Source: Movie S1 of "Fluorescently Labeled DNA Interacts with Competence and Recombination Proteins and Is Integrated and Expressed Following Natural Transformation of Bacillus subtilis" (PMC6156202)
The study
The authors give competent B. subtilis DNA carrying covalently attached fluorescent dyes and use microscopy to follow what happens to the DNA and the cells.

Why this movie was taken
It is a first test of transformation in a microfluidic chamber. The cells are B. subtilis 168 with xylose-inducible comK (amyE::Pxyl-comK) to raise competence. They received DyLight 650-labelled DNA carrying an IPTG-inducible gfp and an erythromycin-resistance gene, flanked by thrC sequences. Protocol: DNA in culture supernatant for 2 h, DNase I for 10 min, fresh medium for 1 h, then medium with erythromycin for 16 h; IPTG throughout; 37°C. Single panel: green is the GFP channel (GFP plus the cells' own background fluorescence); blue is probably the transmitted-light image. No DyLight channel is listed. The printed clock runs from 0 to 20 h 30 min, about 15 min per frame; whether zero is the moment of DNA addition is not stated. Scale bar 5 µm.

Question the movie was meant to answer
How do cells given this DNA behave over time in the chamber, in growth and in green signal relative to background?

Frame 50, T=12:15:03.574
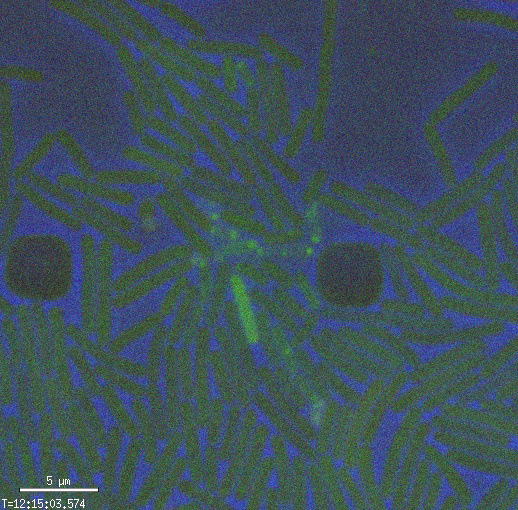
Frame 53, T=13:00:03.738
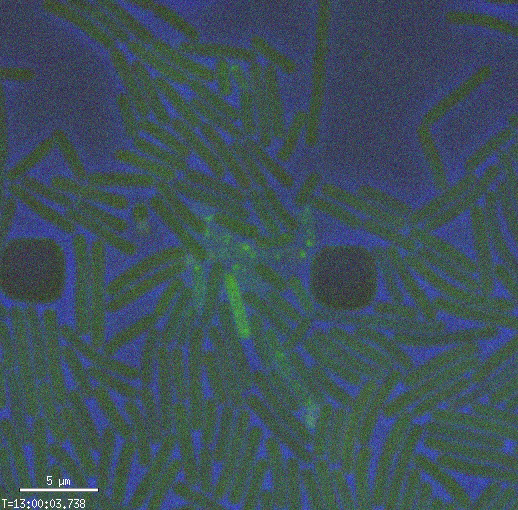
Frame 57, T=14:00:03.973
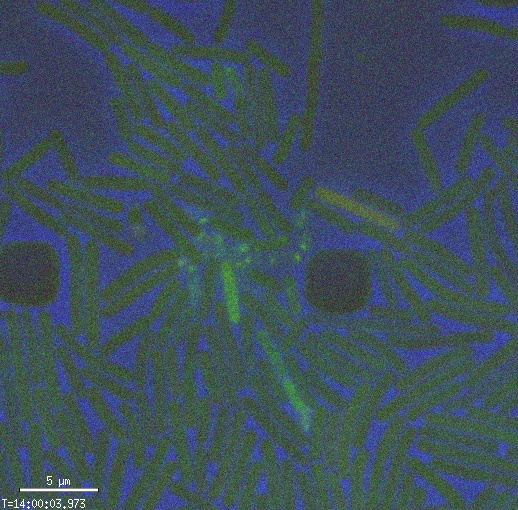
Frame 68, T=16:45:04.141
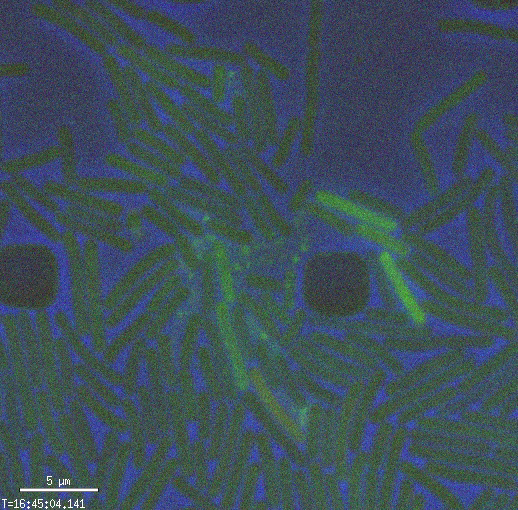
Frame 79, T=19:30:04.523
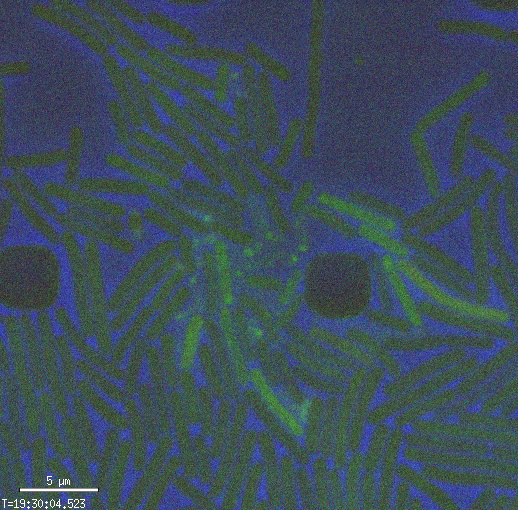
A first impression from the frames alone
The two-step brightening seems to pass between touching cells over hours. Seen: below the central cluster, three rods lying roughly end to end enter the sequence at about 10:15, 14:30 and 16:30. At the right pillar, a rod above it starts near 13:45, a neighbour alongside and a rod beside the pillar follow by about 15:00, and a curved rod touching the latter follows at 19:00. Most of the field stays dim. Inference: a local agent could spread, such as autolysin, prophage or phage, released cell contents or a contact-delivered toxin. Alternatively, sisters inherit the same timer. Lineage and contact make different predictions.

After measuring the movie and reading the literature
Late red-and-green flare-ups cluster among touching bacteria
In one movie nine Bacillus rods (eight clear, one weak) suddenly brighten in red and green, and four or five of the eight later ones touch an earlier one; the clustering is real, but passing from cell to cell is not shown and most touching neighbours stay dim.

The needed tests come first: onset order was mostly uninformative, and ancestry could not be traced to the start. Passing between cells is therefore not shown.

What is seen is local and abrupt. From about ten hours, nine rods in this single field, eight clear and one weak, brighten in red and green. An automatic search found seven of them separately; two were added from the images. In all seven clean traces green reaches half its rise 15-45 minutes after red. The first detectable rise, however, falls in the same frame in four, and green is earlier in one, so a strict red-before-green start is not established.

They are clustered. Four or five of the eight later rods lie within about half a micrometre of an earlier one, depending on the unresolved order of two pillar rods, against 0.9 expected for random cells (p=0.00025 for five). A like-for-like segmented version gives three contacts (p=0.04) and the same strong distance result. Clustering is not transmission. With onset times shuffled among the same rods, contact order is unremarkable (p=0.39 and 1.0) and distance gives p=0.024 or 0.15. Three rods began without touching a lit cell, and roughly eighteen touching segments stayed dim.

The end-to-end line is partly a later arrangement: its first rod lit inside a raft of parallel rods and then slid upward toward the older bright centre. That centre, bright by frame 9, became granular debris by about frames 29-46, so cells do break down nearby. Released material is plausible, but so is a poor shared environment.

Kinship remains open. Two chain rods shared a raft and two pillar rods came from one packet, while one rod's apparent sister stayed dim (one pair, by eye).

I favour staggered damage in a shared environment, at about even odds. Death is inferred: there is no viability dye and most lit rods remain phase-dark. GFP alone does not explain the red, but late expression is not excluded.

The paper mentions a few cells above background; Fig 5, its figure for this experiment, shows phase contrast only. Movie 3, the one other movie with both colours and the same recipient, showed no such rods by eye at coarse sampling; the others cannot test it. The nearest paper opened, on drug-treated E. coli, separates dead from dormant cells but, in the passages read, not neighbour sequences. More fields, a viability dye, full lineages and prophage-cured or autolysin-deficient strains would decide it.

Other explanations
1. Contact-passed agent (autolysin, prophage or phage, toxin, contents): about 17%. For: 4-5 of 8 later events touch an earlier one; P1, P2, P3 and P4 are connected; one order test p=0.024. Against: C1, P1 and X start without contact; P2 and P3 are not separable in time; about 18 touching segments stay dim; the other order tests are p=0.15 to 1.0. Decisive strains and strong-flow tests cannot be run here.
2. Inherited timer in sisters as the sole cause: about 13%. For: C1 and C2 lay in one raft; P3 and P4 emerged from one packet. Against: P2's apparent sister, the left half of a rod dividing at frames 29-32, stayed dim to the end (1 pair, by eye). Lineage to frame 1 could not be completed, so this rival is not excluded.
3. Late GFP expression by transformants: about 15%. For: strain, IPTG, and the authors' few cells above background; green starts in the same frame as red, or earlier, in 5 of 7 clean traces. Against: GFP alone does not explain the red gain, which reaches half-rise first in 7 of 7 clean traces.
4. Imaging artefact: below 5%. No repeated frames, drift corrected, only single rods change. Spectral bleed-through cannot be the whole account, since red falls while green still rises.

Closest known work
PMC5738893 (opened, passages; nearest opened paper): E. coli after ampicillin in microfluidics, separating lysed, dead-but-unlysed and dormant cells with GFP reporters and live/dead staining. Same: single-cell fluorescence and fate under drug. Differs: species, drug, cells in separate channels, a real viability stain, and no neighbour sequence in the passages read. Left as new here: spatially clustered, staggered red-and-green brightening in one packed B. subtilis field.
PMC6156202 (opened): source; a few GFP-positive cells, no spatial order.
PMC3487849 (abstract only): competence-regulated, lysis-independent DNA release in B. subtilis.
PMC10516654, PMC10586365 (abstracts only): SPbeta prophage lytic control and its BlyA autolysin; candidate agents only.
PMC8849057 (abstract only): B. subtilis time-lapse screen for heterogeneous expression.
Four short searches found no match; this does not show absence from the literature.

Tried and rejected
Frame duplication and drift: excluded or corrected. Debris contact with a fixed green threshold: rejected as a clean test because the mask also caught ordinary dense layers. Mapping events to watershed segments misplaced P2, P3 and P4, so event masks were used; both results are reported. My first draft said the search found eight rods (it found seven separately), that no other movie was comparable (movie 3 is, by channels), and that red comes first without qualification (true for half-rise, not threshold onset); all three are corrected. Lineage by eye, from frames 11-20 onward, was incomplete. No permutation conditional on kinship was possible. Masks were taken at different times, and C1 used its later position for its contact with C2.

